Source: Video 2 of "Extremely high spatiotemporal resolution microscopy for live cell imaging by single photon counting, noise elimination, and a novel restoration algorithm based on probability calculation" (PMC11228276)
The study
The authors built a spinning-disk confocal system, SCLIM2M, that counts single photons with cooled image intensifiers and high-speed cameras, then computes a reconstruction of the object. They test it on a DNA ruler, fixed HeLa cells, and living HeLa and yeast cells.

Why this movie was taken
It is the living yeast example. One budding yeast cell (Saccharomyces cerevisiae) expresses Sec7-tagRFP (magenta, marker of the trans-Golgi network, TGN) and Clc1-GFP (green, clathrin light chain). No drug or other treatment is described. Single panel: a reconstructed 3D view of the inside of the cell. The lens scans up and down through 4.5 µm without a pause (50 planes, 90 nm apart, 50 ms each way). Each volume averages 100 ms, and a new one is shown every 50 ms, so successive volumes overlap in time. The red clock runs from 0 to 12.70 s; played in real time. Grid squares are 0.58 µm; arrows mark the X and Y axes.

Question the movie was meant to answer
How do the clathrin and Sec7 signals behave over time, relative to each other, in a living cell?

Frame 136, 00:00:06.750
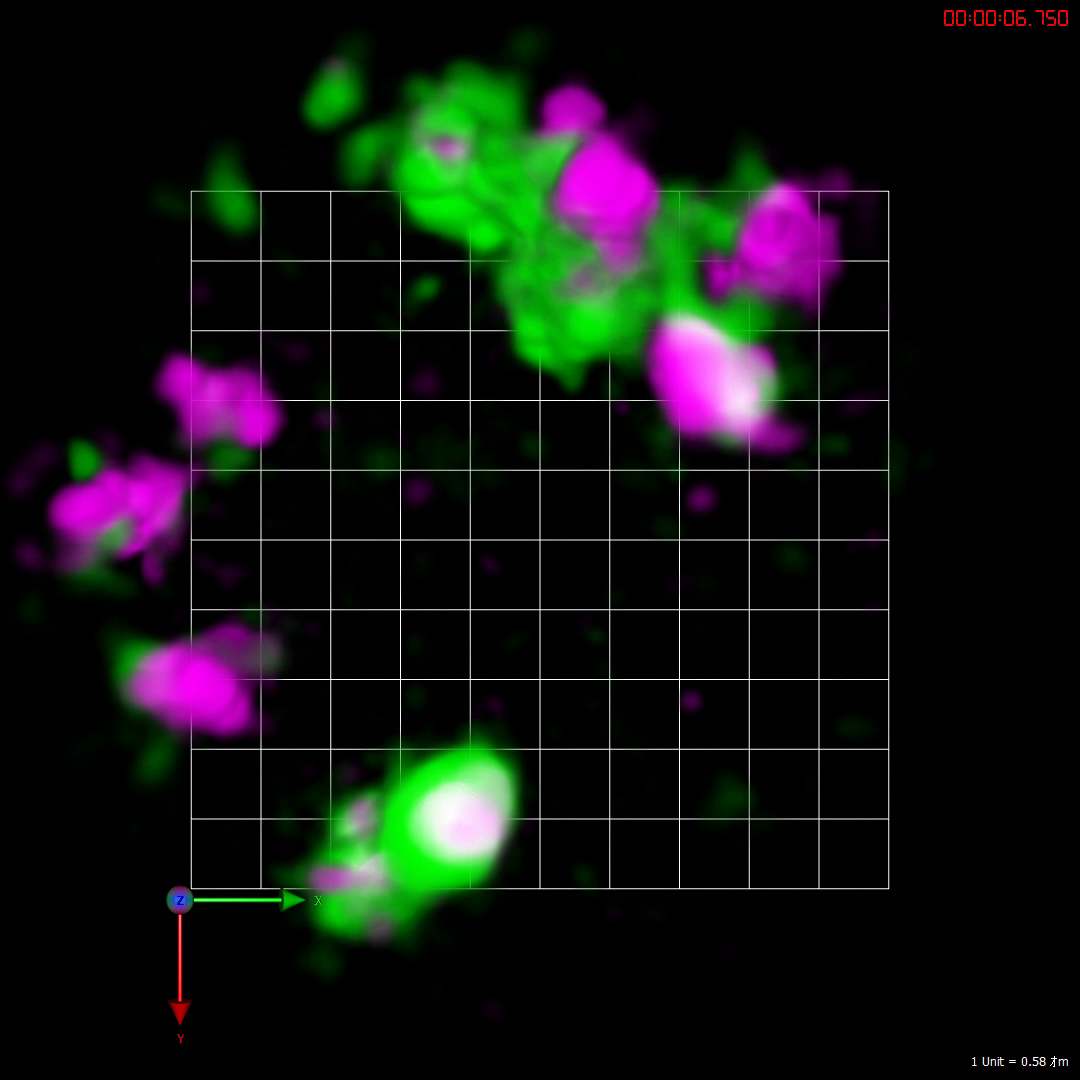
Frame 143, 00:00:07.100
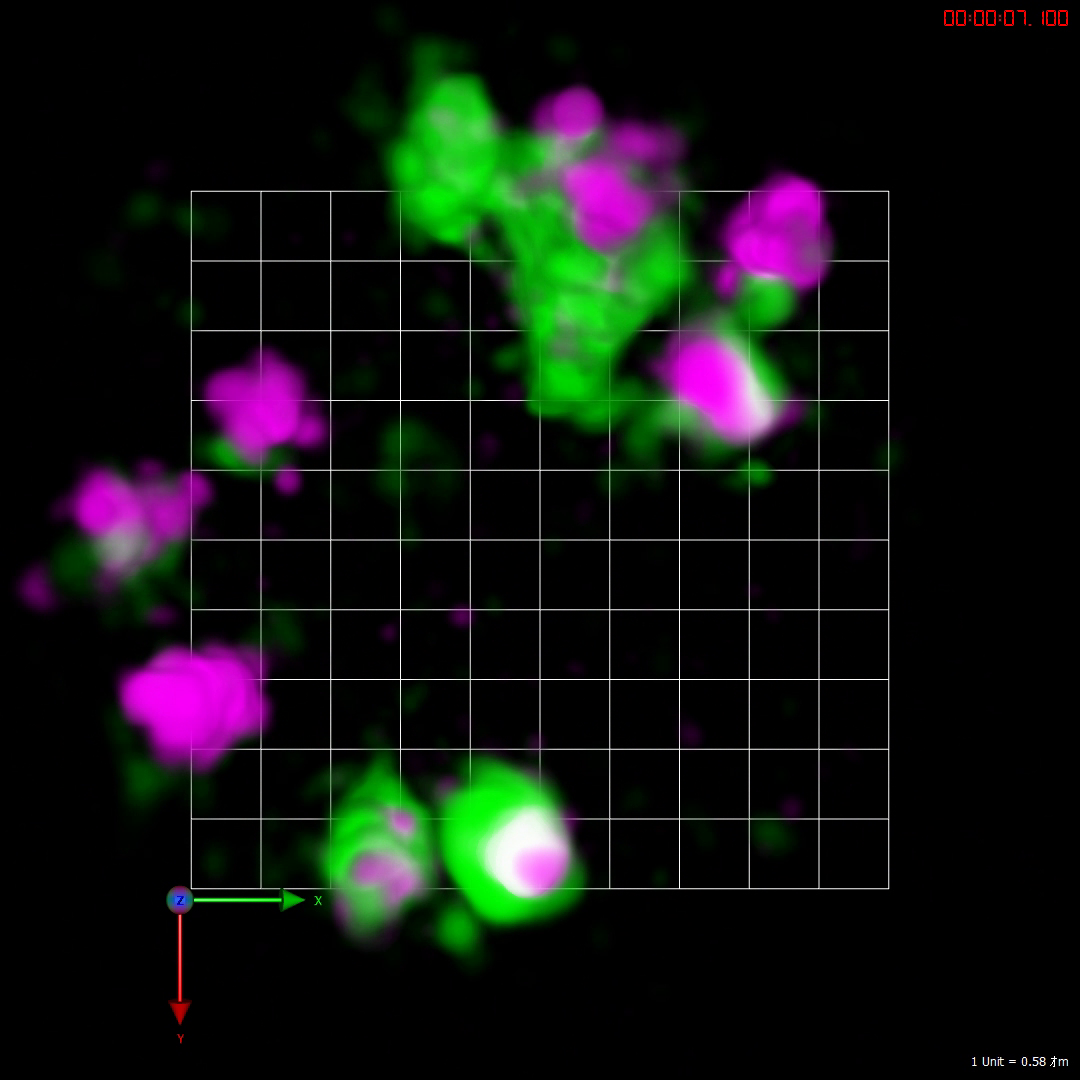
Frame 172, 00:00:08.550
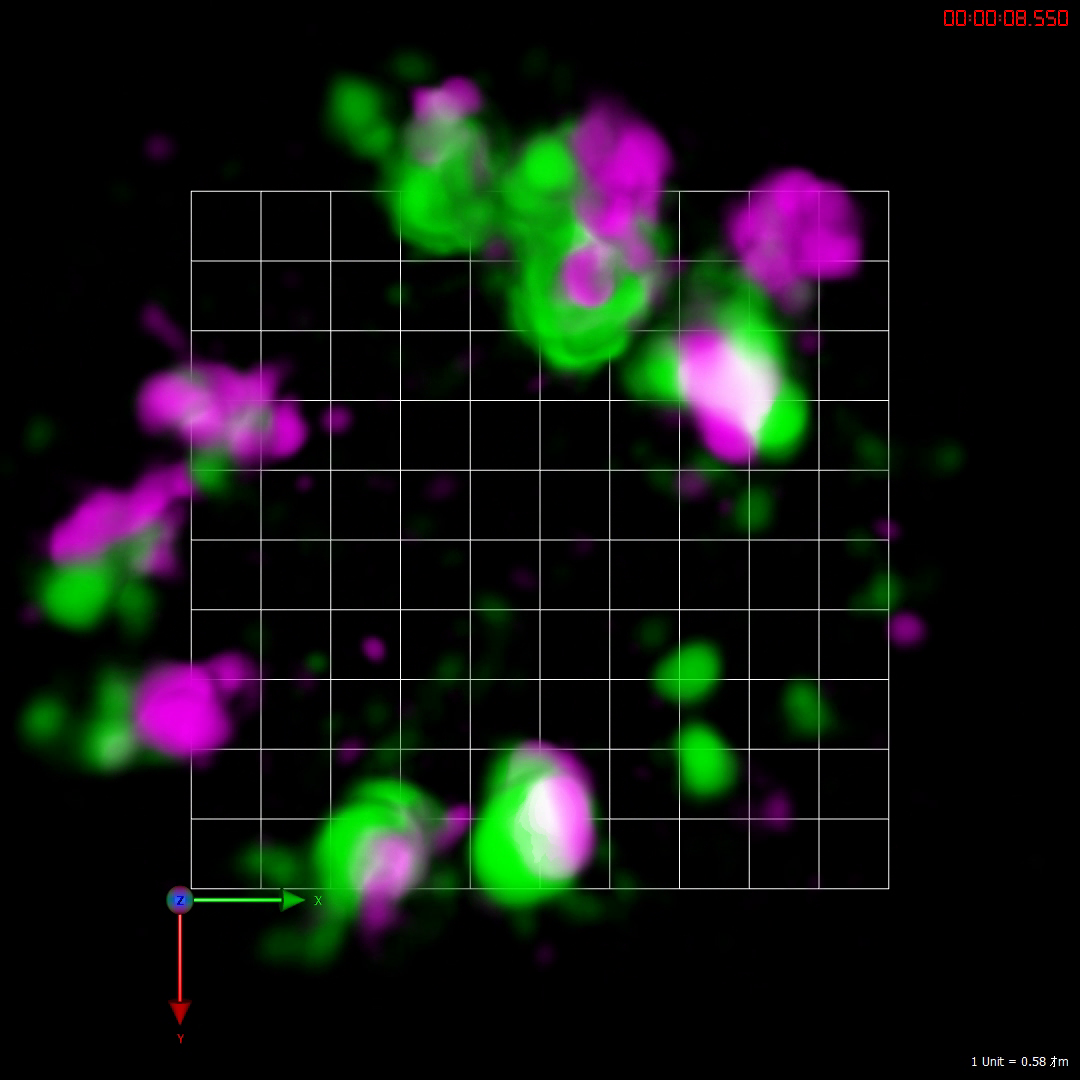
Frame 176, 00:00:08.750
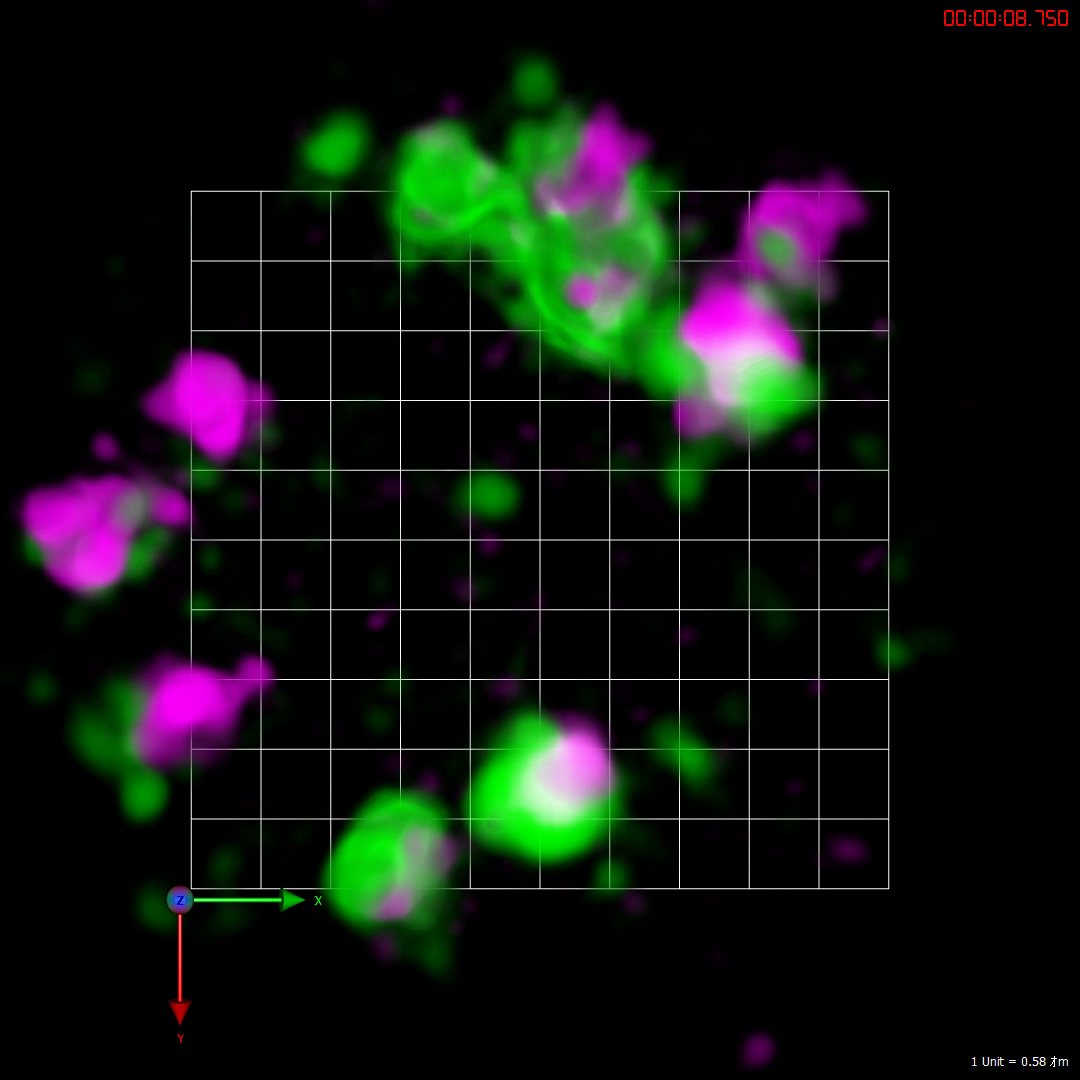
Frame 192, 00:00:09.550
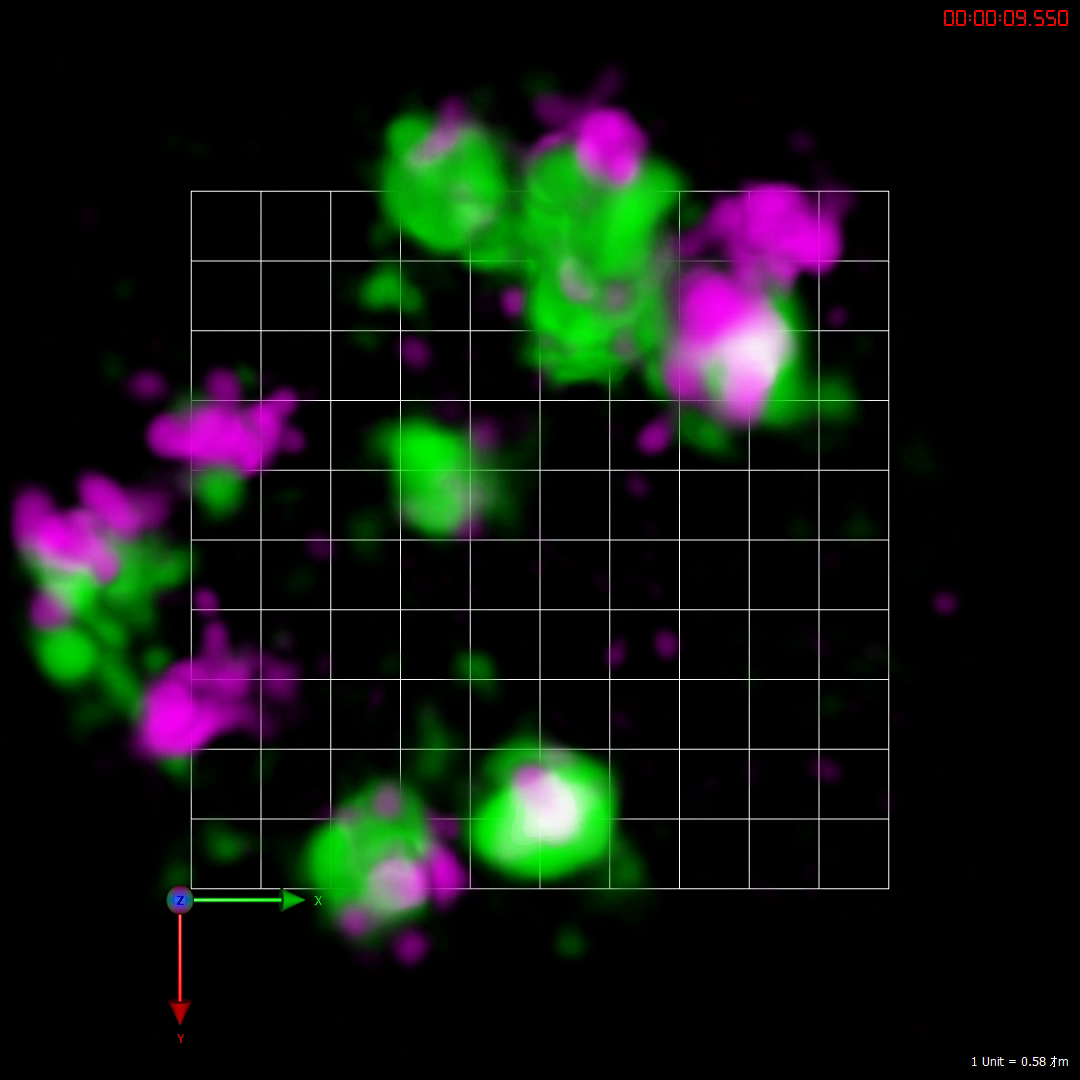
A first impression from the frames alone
Clathrin coverage of one TGN body rises within a few seconds while its Sec7 is largely kept. Seen: clathrin overlaps under 10% of this body's visible Sec7 area for most of the first 2.5 s, about a quarter from 4.5 s, and mostly 45-80% from 6.25 s until near the end, while its Sec7 area falls only about 15%. Established: in slower imaging, clathrin joins Sec7 compartments that last minutes and peaks after Sec7. Inference: this is the best candidate for a coat-assembly phase caught at sub-second sampling. Most of the gain takes about 3-4 s and comes in steps, so assembly may be burst-like and not a smooth ramp.

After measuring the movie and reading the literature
Clathrin gathers on one Golgi compartment
In one living yeast cell, one of four late-Golgi compartments that began with little clathrin went from almost no overlapping clathrin to overlap on about half of its visible face within several seconds while keeping most of its Sec7 marker, which fits a maturation step already published by the same group.

Two things cannot be settled here and come first. The movie is one fixed 3D view, so I cannot show that the clathrin lies on the Sec7 membrane and not above or below it. And when I asked whether the green moves with the Sec7 body, the answer was weak: only one of four correlations reached, barely, the level of shifted data.

The late Golgi of budding yeast is a set of separate cisternae that mature. Sec7 marks the late stage, and clathrin joins such cisternae before they break up (established). What is seen here is a rise of clathrin overlap in 1 of 4 tracked bodies that began Sec7-rich and clathrin-poor, in one cell. Overlap went from 3% of the Sec7 mask (0-2.4 s) to 57% (6.3-9.4 s) in non-overlapping volumes, and rose at all four thresholds tried. Green just outside the body rose too, and Sec7 area fell by about 13%. The rise starts before the listed frames and takes about 3-7 s. Overlap later falls, while the body touches its neighbours; I do not interpret that.

Display artefacts do not explain the main rise. Another body lost more Sec7 brightness without a comparable gain before 11 s, and whole-frame green rose only about 10% in the first 7.5 s. Contact with the crowded clathrin group began earlier than I first reported: half of frames 127-150 show it. Yet overlap was just as high in frames when the body was clear of the group. Against uniqueness, all three comparison bodies gain some clathrin overlap in the last second.

Burst-like assembly is not supported. Step and ramp models fit about equally, with two of four simulation tests leaning to steps. The pattern around the body changes within 100 ms, but so does that of other dim bodies, so noise may be enough.

The source paper shows this body only at time zero (Figure 7A) and describes clathrin assembling on another cisterna (Figure 7C). The same group had reported with the same marker pair that clathrin appears as dots on an existing Sec7 compartment and gradually covers almost all of it, after the Sec7 peak (PMC6703704).

So the observation stands, maturation-linked clathrin accumulation is the likeliest reading (about 0.7), and its mechanism is untested. What is left as new is one finely sampled example. The other movies have no clathrin and cannot repeat it.

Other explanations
1. Clathrin vesicles or a separate clathrin body above, below or beside the Sec7 body: about 0.2. For: depth untestable, weak co-motion. Against: green lies on several sides and overlap stays high on average for over 6 s. 2. Contact with the crowded clathrin group: about 0.05 for the main rise, higher after 9 s. For: the body centre was under 15 px from the largest clathrin mass in 23% of frames 101-126, 50% of 127-150 and 73% of 176-190, so contact is earlier than I first wrote. That mass can include the body's own green once they join. Against: equal coverage in the far frames above. 3. Fading Sec7 unmasking hidden green in the opacity display: about 0.04. For: whole-frame magenta sum 20.6 to 12.9. Against: L1 faded more without a comparable gain before 11 s, and green outside the mask rose. 4. Global green gain: about 0.01. Whole-frame green sum varied 16.5-18.8 up to 7.5 s, then 22, against about tenfold here. Bleed-through: early saturated Sec7 shows almost no green. Splices: no jump in frame differences.

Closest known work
Nearest: PMC6703704 (Tojima 2019, opened at text), same group and same Clc1-GFP / Sec7-tagRFP pairing; the source cites it for the yeast materials. Most Clc1 appears on pre-existing Sec7 compartments, Sec7 peaks first, and Clc1 starts as several dots and increases gradually 'to cover up almost the entire region of the compartment', then fragments. GGA accumulates in the rise and AP-1 in the decay of clathrin. Same: the event seen here. Left as new: only a finely sampled example in 1 body, with an apparent rise time of about 3-7 s. PMC7338053 (opened at passages): Gga2 moves with Sec7 and AP-1 arrives 20-40 s later; no clathrin time course in the passages read. PMC11567898 (opened at passages): mammalian ARF1 compartments with clathrin; different system. PMC7997971 (not opened, abstract opening only): clathrin and AP-1 zones in plant TGN. Daboussi 2012, cited in these papers, not opened.

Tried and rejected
Burst-like assembly: BIC near equal to ramp; ramp simulations gave p = 0.03, 0.47, 0.05, 0.35 (uncorrected, overlapping measures), so two of four lean to steps but not consistently. Mobile patches: not distinct from other dim bodies. Co-motion: weak. Global gain, bleaching, bleed-through and splices: not the main cause. First measurement run failed for memory. L2 dropped and L1 hand-anchored. Masks are ragged after about 9 s, so the late fall is not interpreted. Seven literature searches found no sub-second clathrin assembly study at the yeast TGN other than the source.

